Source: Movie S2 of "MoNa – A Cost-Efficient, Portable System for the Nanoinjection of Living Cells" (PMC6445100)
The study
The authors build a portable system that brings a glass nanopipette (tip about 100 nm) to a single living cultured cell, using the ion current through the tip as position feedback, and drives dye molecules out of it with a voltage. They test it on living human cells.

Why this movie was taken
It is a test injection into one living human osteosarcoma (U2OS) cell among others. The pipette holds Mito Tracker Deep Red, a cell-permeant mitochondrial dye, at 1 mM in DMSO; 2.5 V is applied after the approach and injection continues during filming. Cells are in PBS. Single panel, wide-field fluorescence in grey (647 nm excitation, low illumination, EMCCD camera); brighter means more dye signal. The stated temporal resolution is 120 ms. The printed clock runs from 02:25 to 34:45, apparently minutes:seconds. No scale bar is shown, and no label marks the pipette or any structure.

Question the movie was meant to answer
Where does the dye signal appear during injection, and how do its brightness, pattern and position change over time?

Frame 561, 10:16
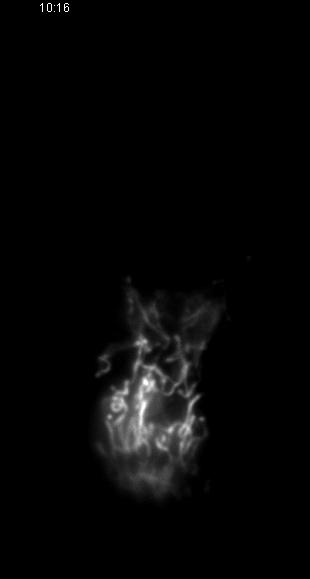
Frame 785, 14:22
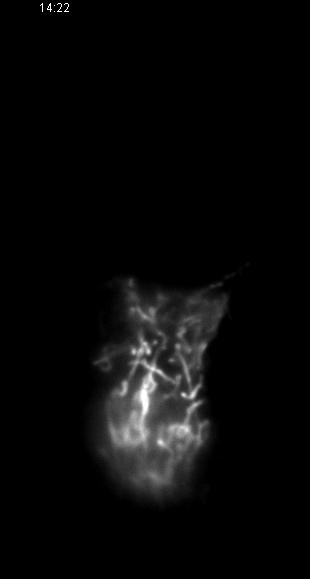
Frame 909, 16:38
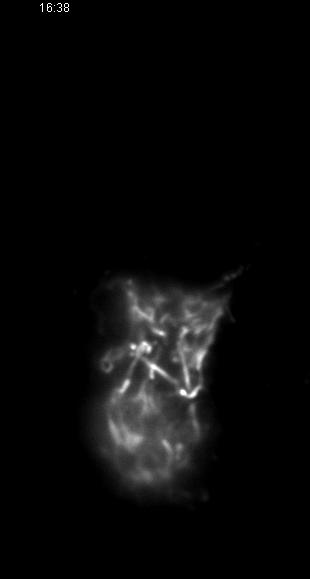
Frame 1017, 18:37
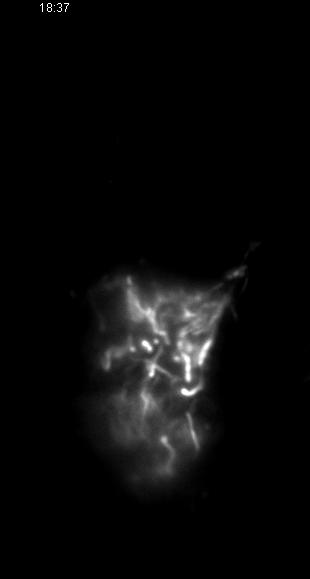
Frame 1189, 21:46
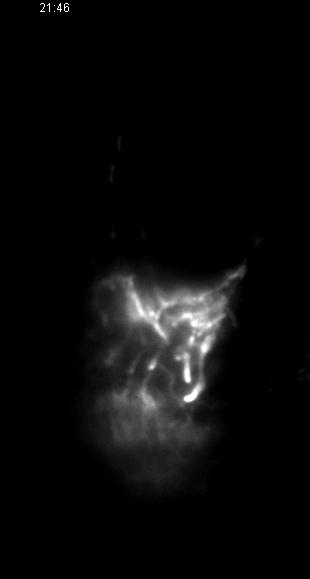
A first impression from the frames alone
A zone of hyper-bright mitochondria travels slowly away from the delivery region, and each station dims after its turn. Frames: the brightest mitochondria are beside the presumed nucleus and first spot until about frame 788, across the middle at about frames 889-1191, and at the concave margin at about frames 1292-1597. Each set later becomes dim or hazy. Simple capture near a source predicts a fixed gradient that is always brightest near the source. Inference: overloaded mitochondria may release dye that the next polarised ones recapture, giving a relay of loading and failure. A progressive tilt or rounding of the cell through focus, or a changed delivery site, could also move the bright zone. The crowded half reappearing labelled after frame 1597 favours focus for part of the effect. No note treats the sequence as one process.

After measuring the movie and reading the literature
Overfilled mitochondria brighten, then fail, near to far
In one cell injected with a mitochondrial dye for half an hour, mitochondria near the first stained spot brightened and lost their dye earlier, on the whole, than those toward one far edge, but nothing shows that dye lost by one fills the next.

The cause of what follows is untested: there is one cell, one focal plane and no second marker. The only available test for recaptured dye was negative but weak.

A bright zone does travel. Dye first appears near y 400. The brightest mitochondria stay there until about frame 800, lie in the middle near 1000-1200 and at the concave margin from about 1400. Peak time of fine structure rises with distance (rho 0.69, bootstrap 0.48-0.78), and time of loss more loosely (0.57, 0.21-0.71). The order holds toward the margin only; behind the source it is near zero, and within 60 px loss has no order. This is a directional trend, not a radial front.

Part of the dimming is real loss of dye. An automatic search found 34 abrupt local losses and only 7 sudden appearances by the same rule run backwards. Loss time rises with distance (rho 0.77; 0.53 for the 25 before the refocus), partly because an object must be bright before it can be lost. The hook falls from saturation to a maximum of 157 in about 13 s. The clearest losses come after the refocus: margin rods vanish one by one by about frame 1741, while the fine reticulum in the same plane keeps its contrast.

Focus also matters. The lower half blurs from about frame 650, and refocusing near 1597 sharpens it. That step adds only about 66k units, against a fall of about 350k, and no bright rods return. But the lower sum had partly recovered before the refocus, so this budget is not decisive.

The relay is the weak part. The far half gains fastest while the near half falls, but it was accelerating before, and ongoing supply could explain the gain. Around 2 of 2 collapses, unsaturated surroundings do not exceed controls. Saturation hides the likeliest receivers. A simpler account, about 60% likely, is that dye fills and poisons near mitochondria and then reaches the next working ones. This dye blocks respiration at 500 nM, and other lipophilic cations cause swelling, then depolarisation.

The authors report breakdown and stress after about 30 min. The movie shows abrupt losses from about clock 12 min (frame 669) and mostly from 15 min; their text gives neither this nor the order. Fig. S1, the only figure of this experiment, could not be opened; Figs 2, 3 and 5 show other experiments. Eight searches found no paper describing this order during point injection, though its parts are known. A stopped dye pulse, z-stacks and an independent matrix marker would decide.

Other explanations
1) Release and recapture relay, about 10% as main driver. For: far gain is fastest (87-124k per 48 frames) as near signal falls, with whole-field signal nearly flat. Against: far gain was accelerating before (48, 57, 75, 90k); in 2 of 2 collapses tested, unsaturated surroundings beyond 24 px changed by 0 to +5 (hook) and 0 to +8 (tubule) grey levels, within the spread of the control windows (-3 to +7; +1 to +9). The likeliest receivers were saturated, so it is not excluded. 2) Focus, rounding or tilt, about 25% as main cause, and certainly part. For: the lower half blurred before it dimmed (fine/coarse 0.40 to 0.30, frames 601-937); the refocus raised bottom fine-structure RMS from 1.4 to 6.1. Against: it raised the lower sum only from 752 to 818k, after a fall from 805 to about 455k; bright rods did not return; losses continued in fixed focus. The lower sum had, however, already recovered to about 650-750k before the refocus, so the budget is not a clean test, and clipped black can hide defocused light. 3) Phototoxicity or bleaching, about 5% alone: light may add to dye load, but 10-20 s single-object losses are not bleaching. No dark control. 4) Moved pipette: cannot be tested; unseen.

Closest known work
Nearest opened: PMC8361836 (passages): the same dye abolishes respiration at 500 nM; no imaging of order. PMC5880956 (passages): lipophilic cations make mitochondria swell, then depolarise, with dye going to cytosol; bath-applied, no near-to-far order. PMC3587568 (passages): micromolar TMRM, release from quenched stores, oscillations and waves; bath-loaded neurons. PMC6009383 (record of about 2,000 characters, essentially the abstract): irradiating part of the CMXRos-loaded mitochondria makes the rest lose potential; trigger is light. PMC3150422 (passages; model): failure spreading by ROS. Not opened, search abstract only: PMC2813265, PMC5264641. Left as new: order of loading and loss during point delivery, in one cell.

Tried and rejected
Shell analysis for released dye, 2 of 2 collapses: no excess over 6 and 3 control windows, saturation limits power. Budget as evidence for recapture: supply alone could suffice. Pure defocus as sole cause: fixed-focus losses speak against it. Motion as the source of the abrupt losses: the same detector run backwards gives 7 events against 34, so up to about a fifth may be motion. Splice artefact: one jump only, at 1597. Radial front on all sides: rejected, no order at y>=400. Two ROIs (margin left spot, left filament spot) were mis-placed and not used.

